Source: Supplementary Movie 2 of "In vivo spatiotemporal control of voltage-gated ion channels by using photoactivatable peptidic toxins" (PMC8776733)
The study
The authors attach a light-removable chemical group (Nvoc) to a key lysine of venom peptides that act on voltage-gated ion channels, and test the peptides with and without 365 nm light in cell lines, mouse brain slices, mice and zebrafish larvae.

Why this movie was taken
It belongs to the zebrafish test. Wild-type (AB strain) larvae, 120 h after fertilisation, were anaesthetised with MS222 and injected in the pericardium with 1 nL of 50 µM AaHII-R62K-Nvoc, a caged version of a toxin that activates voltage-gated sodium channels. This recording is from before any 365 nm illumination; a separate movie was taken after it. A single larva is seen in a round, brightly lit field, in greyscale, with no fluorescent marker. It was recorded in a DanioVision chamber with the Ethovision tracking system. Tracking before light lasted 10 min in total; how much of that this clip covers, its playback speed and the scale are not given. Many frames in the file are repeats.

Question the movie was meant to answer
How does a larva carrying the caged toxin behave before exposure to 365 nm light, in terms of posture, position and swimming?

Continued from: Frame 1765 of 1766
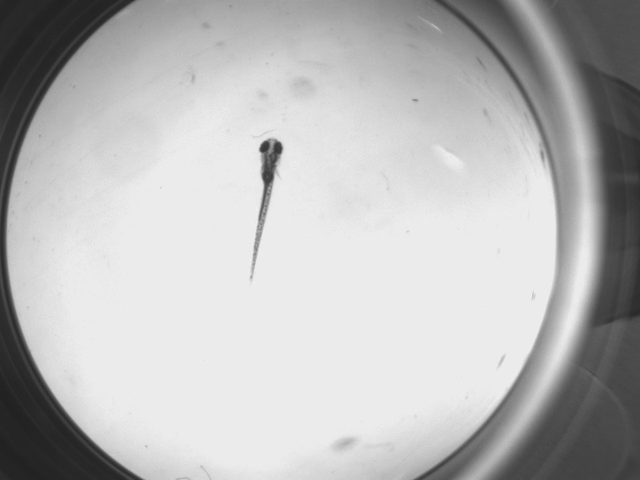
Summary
A zebrafish larva swims when hindbrain and spinal circuits drive axial muscle on the two sides alternately, using sodium channels that open briefly and inactivate. Active AaHII would be expected to slow that inactivation and cause excess firing. Clock time is unknown, so frame numbers serve as times. The larva began straight and still in open water (frame 1), then turned and swam toward the wall (by frame 9). It followed the rim in separate bursts of visible tail beats, partly out of view (to about 405), and crossed open water in a vigorous bout (by 425). It rested long against the wall, with one or two weak strokes early on, rolling partly and recovering (to about 1061), then restarted abruptly (by 1077). More wall-following, turns to both sides and rests broken by isolated weak strokes followed (to about 1533). It then left the wall (1553), turned sharply in open water (1605), released that bend into swimming (1609) and ended with slow forward steps, each with a rear-tail stroke (1693–1765). Bends relaxed after bouts, with no sustained spasm or paralysis seen.

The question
Before 365 nm light, this larva swam in separate bouts, turned in both directions and stopped with a straight body. It was mostly near the wall, but began and ended in open water. Posture was near upright when both eyes were clear (1, 1765), with partial rolls during the wall rest (649, 1061). Frames 9, 425, 1077 and 1553–1609 show swimming and turning; 1609 shows release of a strong bend.

The movie answers the question clearly for gross behaviour, but only partly for normality: speed, beat frequency, rest duration and time out of view cannot be measured reliably. The paper's post-light recording differs plainly: that larva drifts less than half a body length without a swimming bout, bends its trunk once for about 20 frames, then rolls onto its flank for a time. The strong turning bend here was gone within about six frames. This fits toxin activity that the cage had withheld, but the playback speeds may differ, the larva may not be the same one, and no uninjected or light-only control is shown.

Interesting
1. The larva rolled partly during its wall rest, recovered without a swimming bout, then probably rolled slightly again (649–1061). This could mean wall support, residual MS222 or mild toxin leak affecting balance. Healthy larvae can right themselves without swimming by a slight bend near the swim bladder [PMC10006170], so the recovery could be that reflex. I am fairly sure of the roll, unsure of its cause. Side-view imaging of uninjected, vehicle-injected and caged-toxin larvae over time after anaesthesia would test it.

2. Late forward movement used mainly the rear tail, stroke by stroke, unlike the earlier whole-tail turns (1605–1765). Motor circuits may be recruiting weaker drive for slow swimming, in which contraction stays mostly behind the swim bladder [PMC8921517]; pectoral fins may help. Confidence is fairly high for the pattern, moderate for the cause. Similar isolated strokes broke several rests (160, 454, 1243–1291, 1513); they could be weak swims or small twitches. High-speed tail and fin tracking, with spinal or muscle calcium imaging in caged-toxin and vehicle-injected larvae, would test this.

3. The larva left the wall late and stayed in open water (1553–1765). Thigmotaxis could be waning as it recovers from handling or becomes used to the arena, but chance is equally plausible; confidence is low. Full-arena tracking of many larvae, including uninjected and vehicle-injected controls, for the whole ten minutes would show whether this recurs.

